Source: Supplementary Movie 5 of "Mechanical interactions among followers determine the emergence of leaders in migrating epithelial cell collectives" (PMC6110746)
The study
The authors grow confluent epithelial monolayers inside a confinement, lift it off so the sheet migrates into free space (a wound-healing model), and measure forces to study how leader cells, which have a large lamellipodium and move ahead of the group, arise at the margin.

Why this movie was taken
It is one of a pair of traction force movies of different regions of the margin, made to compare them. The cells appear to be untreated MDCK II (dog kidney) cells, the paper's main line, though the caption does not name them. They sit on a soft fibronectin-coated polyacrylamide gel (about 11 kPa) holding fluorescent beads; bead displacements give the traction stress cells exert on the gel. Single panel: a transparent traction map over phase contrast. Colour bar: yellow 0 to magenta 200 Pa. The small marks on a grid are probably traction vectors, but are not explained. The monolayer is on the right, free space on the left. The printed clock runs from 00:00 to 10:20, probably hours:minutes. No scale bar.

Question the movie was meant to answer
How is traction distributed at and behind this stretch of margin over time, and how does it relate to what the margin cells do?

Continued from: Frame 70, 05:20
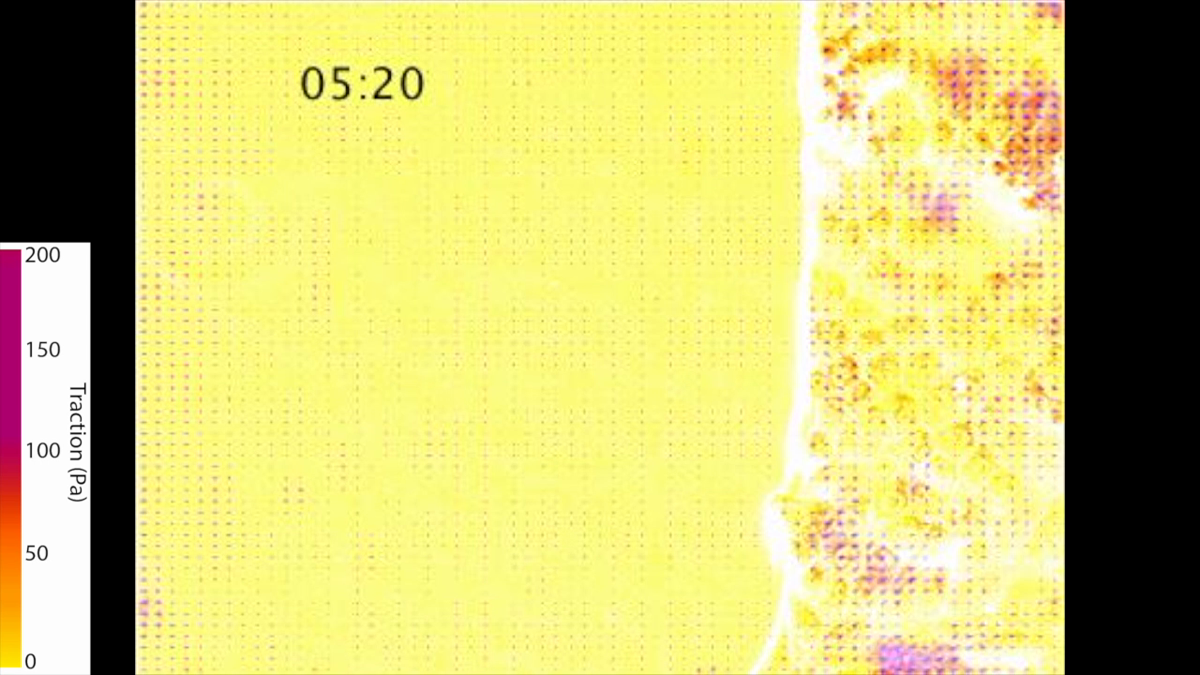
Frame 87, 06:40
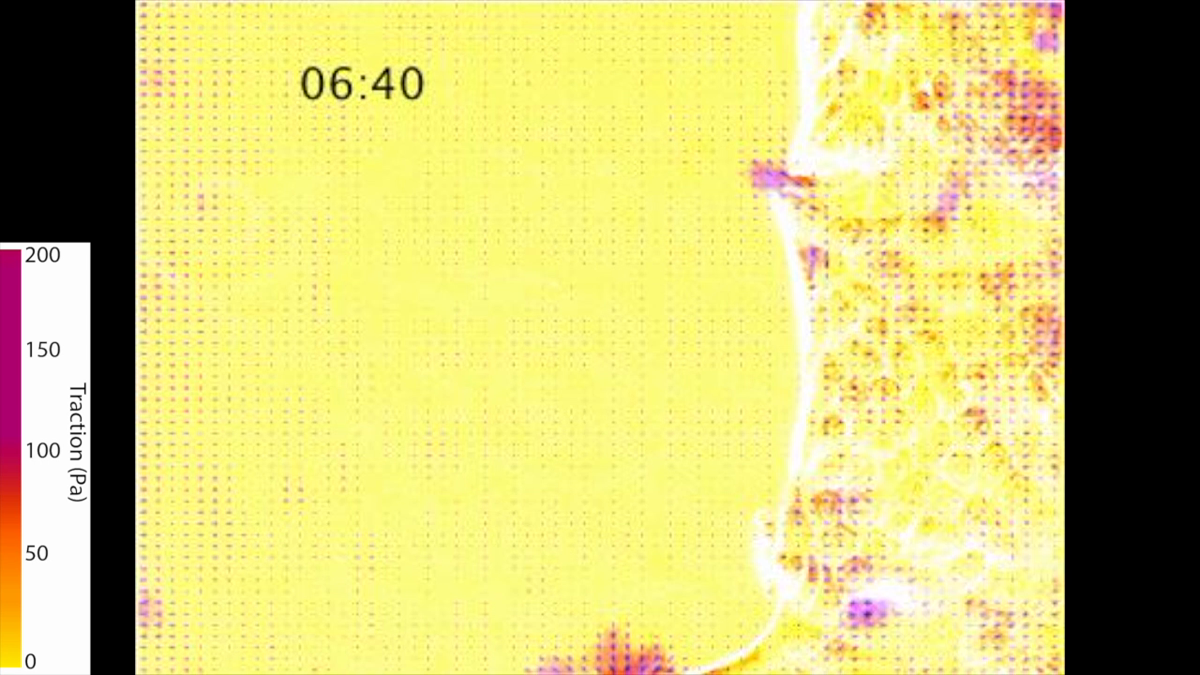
The margin cells now begin pulling hard at the very front, at two new sites rather than at the lobe. Near the upper end, a small edge hotspot appears by 05:40 and a bulge forms there by 06:00. Traction drops by 06:20 while the bulge stays, then returns strongly at a pointed tip by 06:40. This suggests repeated adhesion and contraction under an actin-driven protrusion, at most a leader candidate, since no broad lamellipodium is clear. A compact follower group several cells behind was already gripping before this began, and upper deep followers keep a mostly moderate load, so follower force could be helping here or merely permissive.

At the lower end, the margin sweeps forward as traction ahead of its visible edge rises from faint at 06:00 to strong by 06:40. A thin lamella or a cell beyond the field could produce this. The broad deep group there is replaced at 06:00 by a compact one nearer the margin, which is itself gone by 06:20.

The lobe pushes out a narrow flap by about half a cell width until 06:20, then starts to draw it back by 06:40 as its traction band fragments. It probably failed to anchor new adhesions under the protrusion, which weakens it as a leader candidate.

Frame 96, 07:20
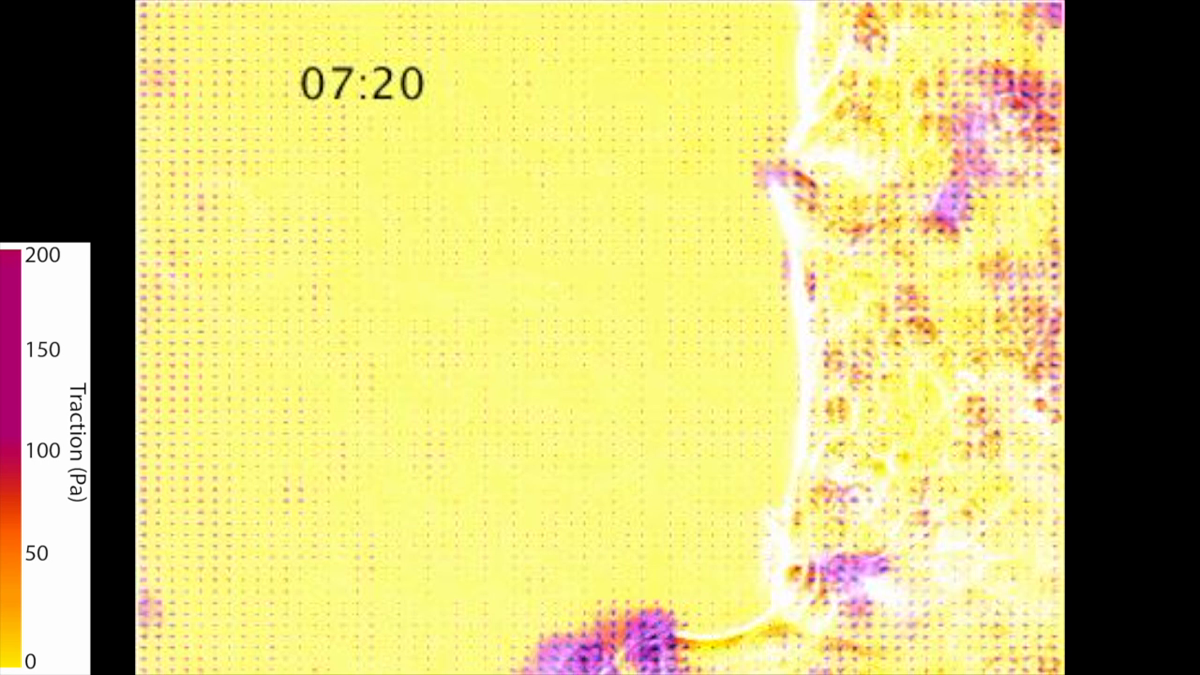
The cells near the lower end now dominate the pull on the gel. Their traction rises to the top of the scale by 07:00 and by 07:20 splits into two strong clusters, as adhesions under load probably mature and reorganise. The visible margin now runs up to this patch, so the force ahead of it probably comes from a thin protruding cell or finger extending beyond the field, the best leader candidate so far. Between it and the lobe the edge is a smooth concave arc. In other MDCK colonies, concave edges assemble actin cables while convex ones build focal adhesions (PMC10482382), so a cable under tension is plausible here.

The lobe draws back further, while followers behind it replace the deeper hotspot with a strong patch closer to the front. Pulling behind a retreating edge shows that follower force alone does not drive protrusion. Near the upper end, the pointed tip stalls and its grip weakens by 07:20, while the compact follower group behind it strengthens and joins the deep domain in an oblique band. Follower pull therefore rises here too without visible advance, which weakens this tip as a leader candidate.

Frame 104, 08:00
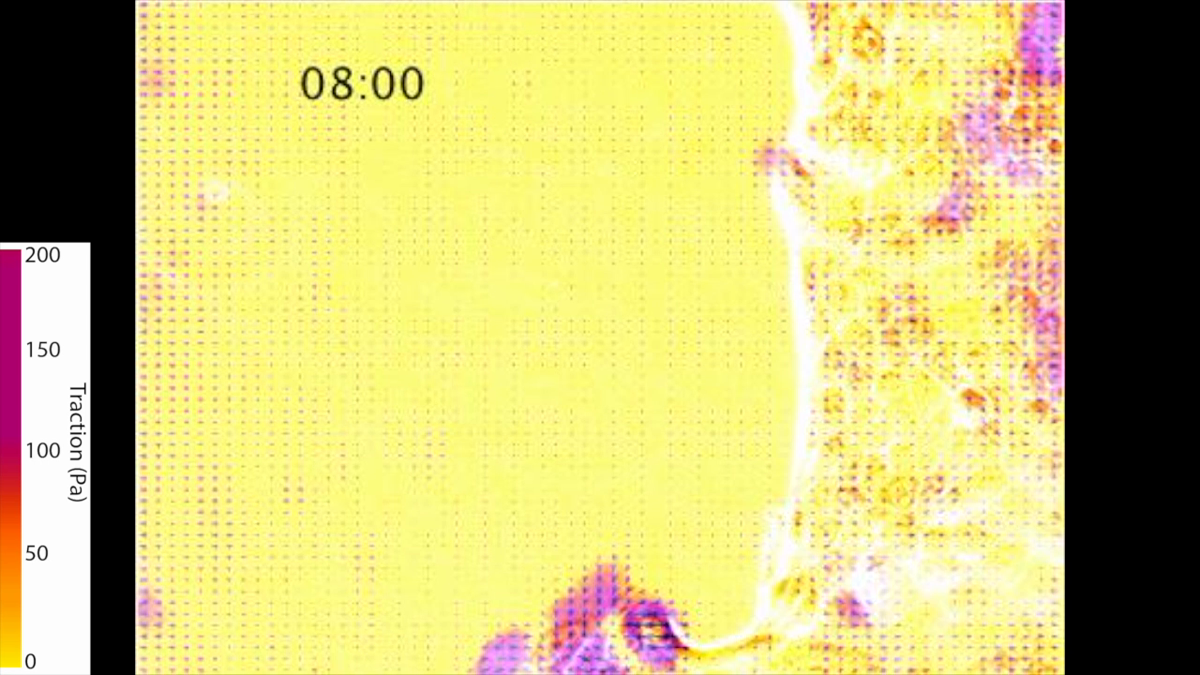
The cells at the lower front spread their grip outward, and most of this change comes after 07:40. A small separate patch appears ahead of the main clusters by 07:40; by 08:00 it is stronger, and another arm of high traction reaches sideways over gel that was quiet. Bright cell edges now show among these clusters, supporting a protruding finger or leader whose spreading edge is building new adhesions, although its full outline lies beyond the field. The concave arc linking it to the lobe bends more sharply, consistent with tension along that edge.

Followers behind the lobe do the reverse: their strong patch shrinks by 07:40 and leaves one spot by 08:00, so this was another pulse, and the lobe barely advances. The two losses and gains may be linked through junctions, but the map cannot show it.

Near the upper end, the stalled tip weakens further and the oblique follower band breaks up, while the deepest rows gain traction. That band was therefore not lasting coupling.

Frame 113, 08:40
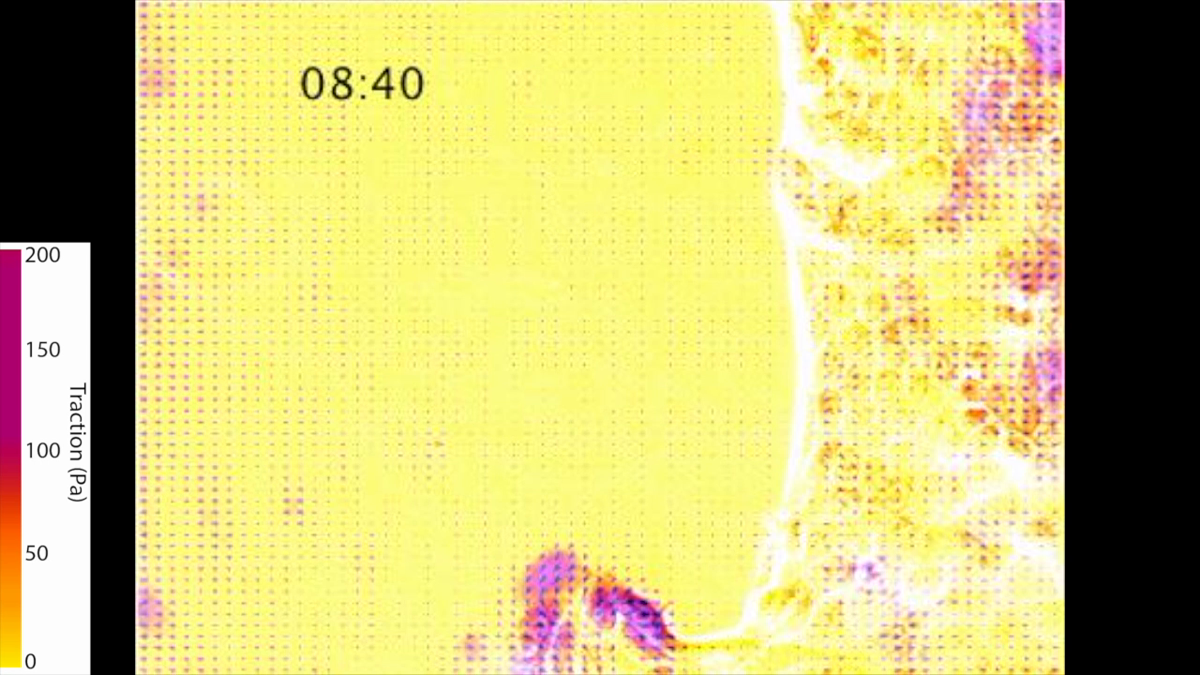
The protruding finger near the lower end now concentrates its pull along its own outline. The separate patch ahead of it has almost gone by 08:20, as the remaining clusters join into a continuous arch; by 08:40 the arch has opened into a front arm and a rear arm around a weakly pulling interior. Its cells are probably loading peripheral adhesions through actomyosin, while those beneath the interior carry less force. The forward patch was therefore transient, weakening my reading of it as lasting new adhesion. The concave edge between finger and lobe becomes shallower, so cells there have filled in slightly, perhaps drawn by edge tension.

Behind the lobe, the last strong spot gives way by 08:20 to a patch deeper in the sheet, which nearly fades by 08:40. The finger keeps its grip, so it does not need strong traction there. Near the upper end, the tip loses its hotspot as the margin beside it advances by up to half a cell width and straightens, arguing further against a leader. One upper follower group strengthens briefly at 08:20, then weakens, while mid-sheet followers spread moderate traction.

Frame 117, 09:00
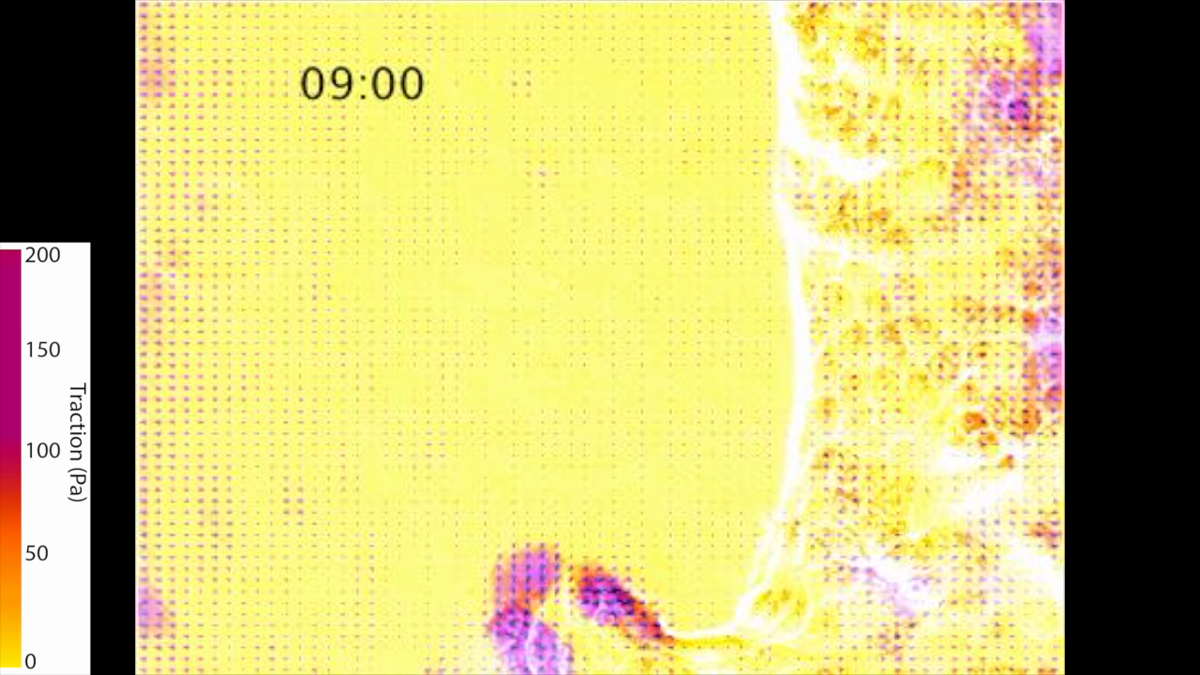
The finger at the lower front shifts its grip farther into free space while the rest of the margin stays almost still. Its front arm moves outward and broadens, with strong traction now under gel that was quiet. The rear arm condenses and also edges forward, leaving a clearer gap of weak pull between them. Such a shift within 20 minutes suggests that the leading cell or cells build and load new adhesions ahead while releasing older ones, using actin-driven protrusion and myosin contraction. This makes the finger a stronger leader candidate, although its outline still lies partly beyond the field. The concave edge behind it barely changes, so it gives no sign of rapid filling-in.

Behind the lobe, the last hotspot spreads into a faint patch, again showing that the finger needs no strong traction there. Near the upper end, followers replace part of their oblique streak with one compact hotspot, while a deep mid-sheet group weakens and its neighbour extends. These look like further local pulses. The upper margin in front of them continues the slow creep it was already making, so the new hotspot brings no visible burst of advance.

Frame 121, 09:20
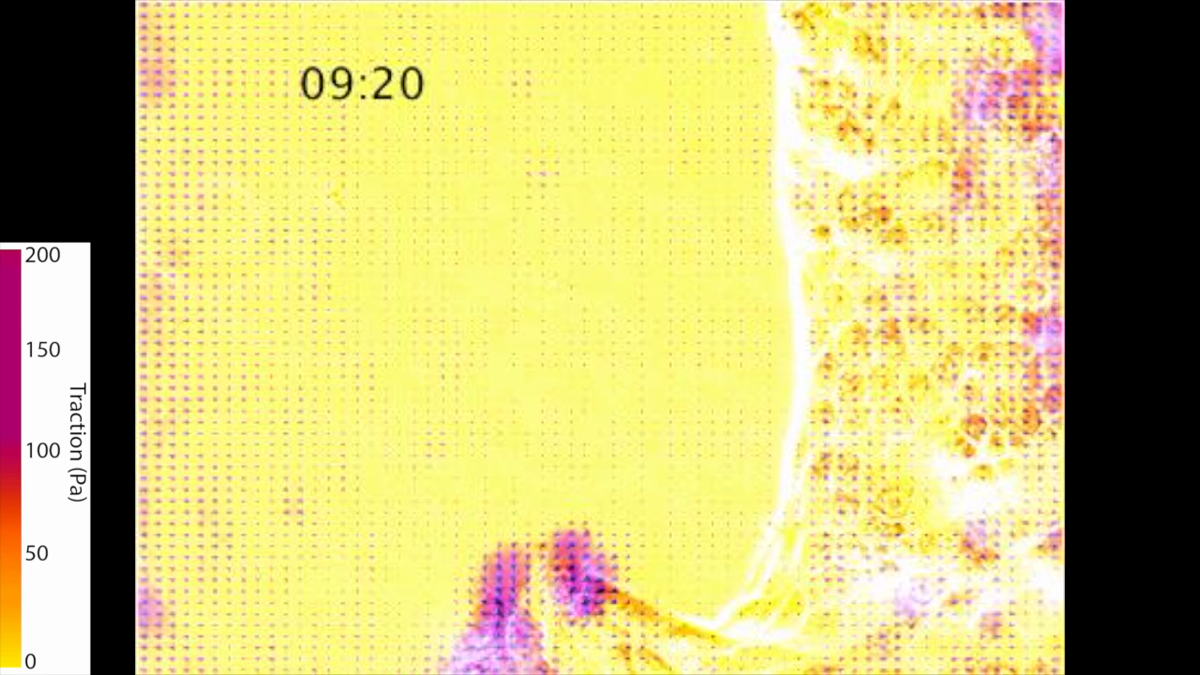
The cells of the finger carry it farther outward and sideways along the free gel, and the tissue behind now fills in. The rear arm of traction moves forward and turns more upright, reaching gel that was quiet, while its old trailing end drops to a thin band of moderate traction. The front arm narrows near its tip but spreads outward at its base. The cells are probably loading new peripheral adhesions as rear ones let go, with the interior still pulling weakly.

The concave edge moves outward within this step and runs straighter from the rear arm toward the lobe, with low traction beneath it, so filling-in has resumed after its pause at 09:00. Those cells may be drawn forward by edge tension anchored at the finger's strong adhesions, though their own protrusion could do the same.

Near the upper end, the compact follower hotspot disperses into a broader patch, another brief pulse. Behind the lobe only small spots appear, and the rest of the margin barely moves.

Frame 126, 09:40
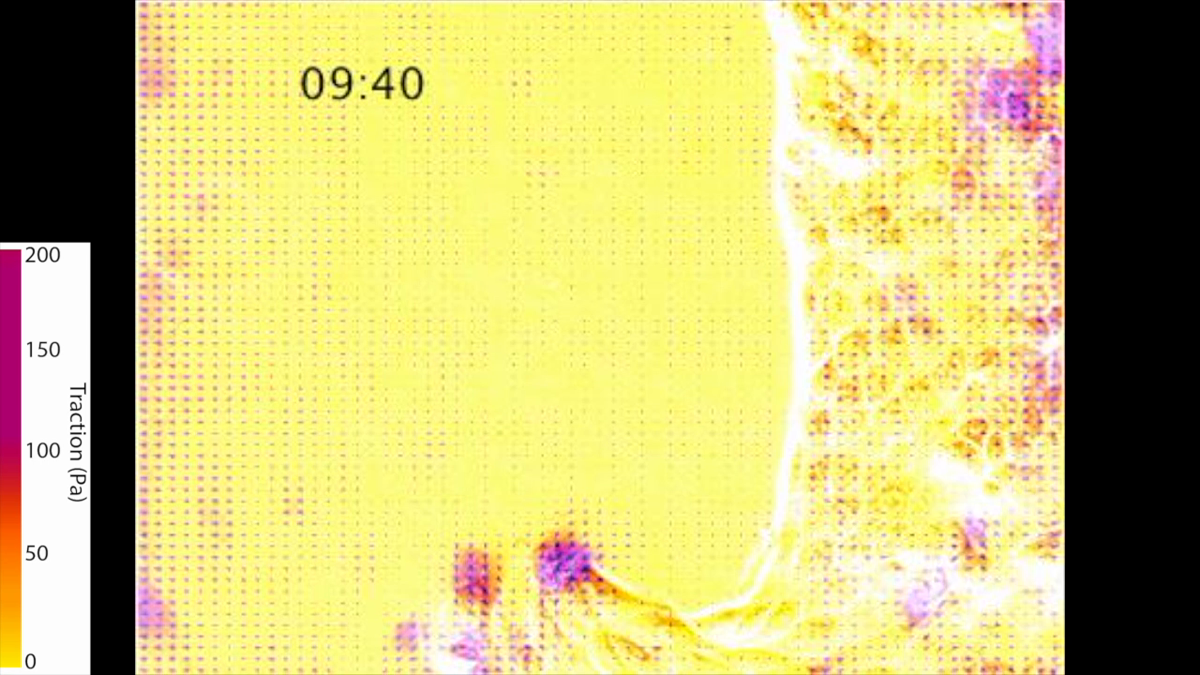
The finger's cells release much of their grip in view, yet the finger keeps moving outward. The front arm loses its broad base and shortens to a compact, moderately strong spot farther ahead, with a small new patch beyond it. The rear arm condenses into one strong focus exactly where the concave edge meets the finger, and summed traction in view falls by about 40%. Large adhesions have probably disassembled as smaller ones load ahead, while that corner serves as an anchor. Some of the lost pull may have passed out of view, because the front arm's base reached the field border, but advance during this drop argues against a simple link between traction strength and speed.

The concave edge keeps advancing, by about half a cell width, and becomes a smoother arc running into the anchor, and cells behind it look drawn out along it with little traction. This fits edge tension held at the corner, perhaps by an actomyosin cable, although crawling could contribute.

Near the upper end, followers rebuild a compact hotspot where one dispersed by 09:20, so that site pulses repeatedly. A deep mid-sheet group fades, and the margin in front of both stays still.

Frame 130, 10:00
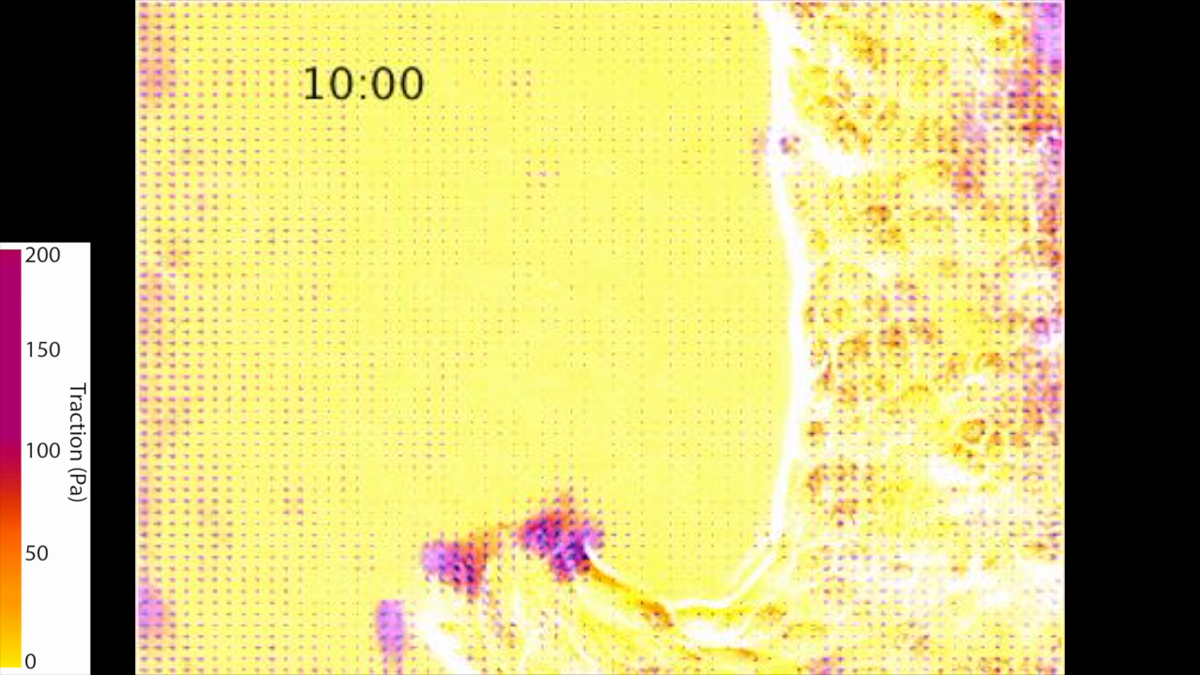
The finger's cells rebuild their grip around a wider front, so the release at 09:40 was a temporary dip rather than a lasting decline. The small patch ahead has become a strong spot farther out, the middle focus strengthens and shifts outward, and the corner anchor broadens forward. A band of moderate traction joins these last two, while the fan-shaped cell body behind them, now clearer in phase contrast, pulls weakly. This suggests a broad leader lamella that loads new adhesions at its periphery through myosin after actin-driven advance. A bright edge just behind the farthest spot is probably part of its far side, so only some of the finger still lies out of view.

The concave edge still ends at the anchor and its trough moves slightly outward over low traction, again consistent with tension along that edge.

Followers do the opposite: the rebuilt upper hotspot disperses into moderate patches, and the small groups behind the lobe fade. A faint spot appears at the upper margin without local advance. The finger therefore strengthens without matching strong traction in the visible followers.

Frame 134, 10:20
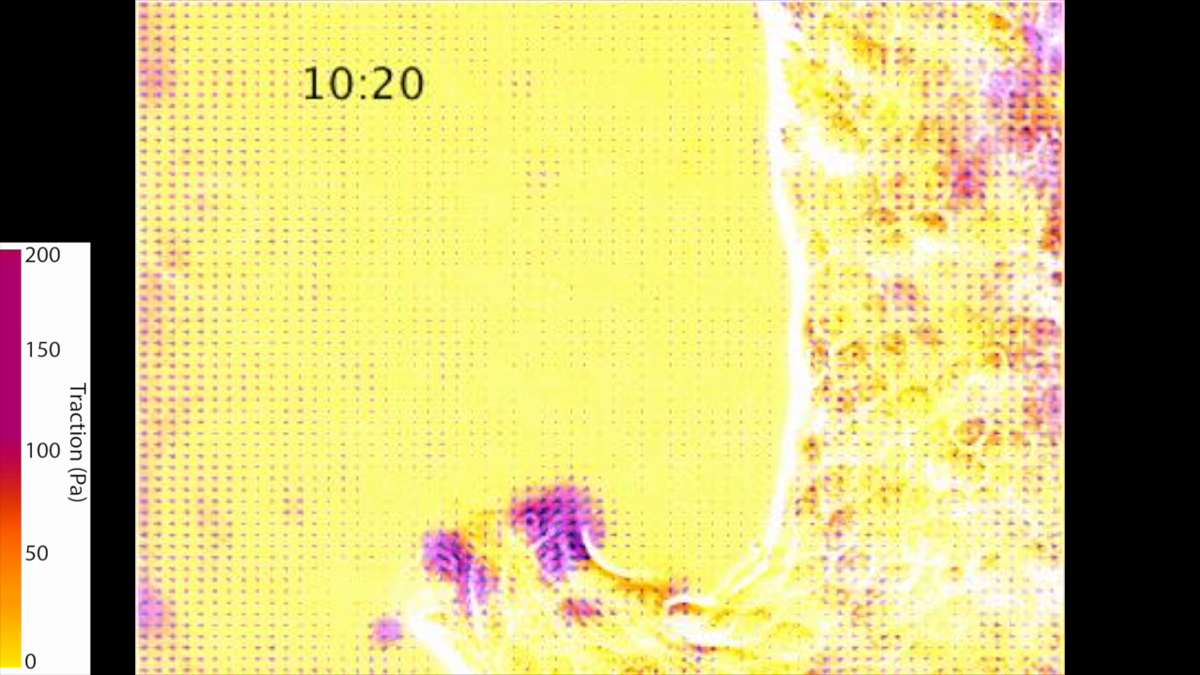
The finger's cells now concentrate their pull at the corner where the concave edge meets the finger. That anchor grows into the largest and strongest visible patch and spreads sideways onto quiet gel, probably as new adhesions there come under myosin load. The middle focus intensifies too, with a trailing arm, but the farthest-forward spot shrinks sharply and the band joining focus to anchor thins. The wider grip I described at 10:00 was therefore partly transient. One small new spot loads behind the anchor, within an otherwise weakly pulling interior.

The concave edge moves slightly outward, with moderate traction along its inner side, so adhesions there share some of the load and a purely suspended cable is less likely.

Upper followers re-form a compact hotspot and nearby patches, while the faint margin spot vanishes and that front barely moves. Over the movie, strong follower traction near the lower end came first but had largely released hours before the finger appeared, while upper followers pulsed behind a margin that crept only one or two cell widths. A follower pulse therefore does not by itself predict where a leader forms.

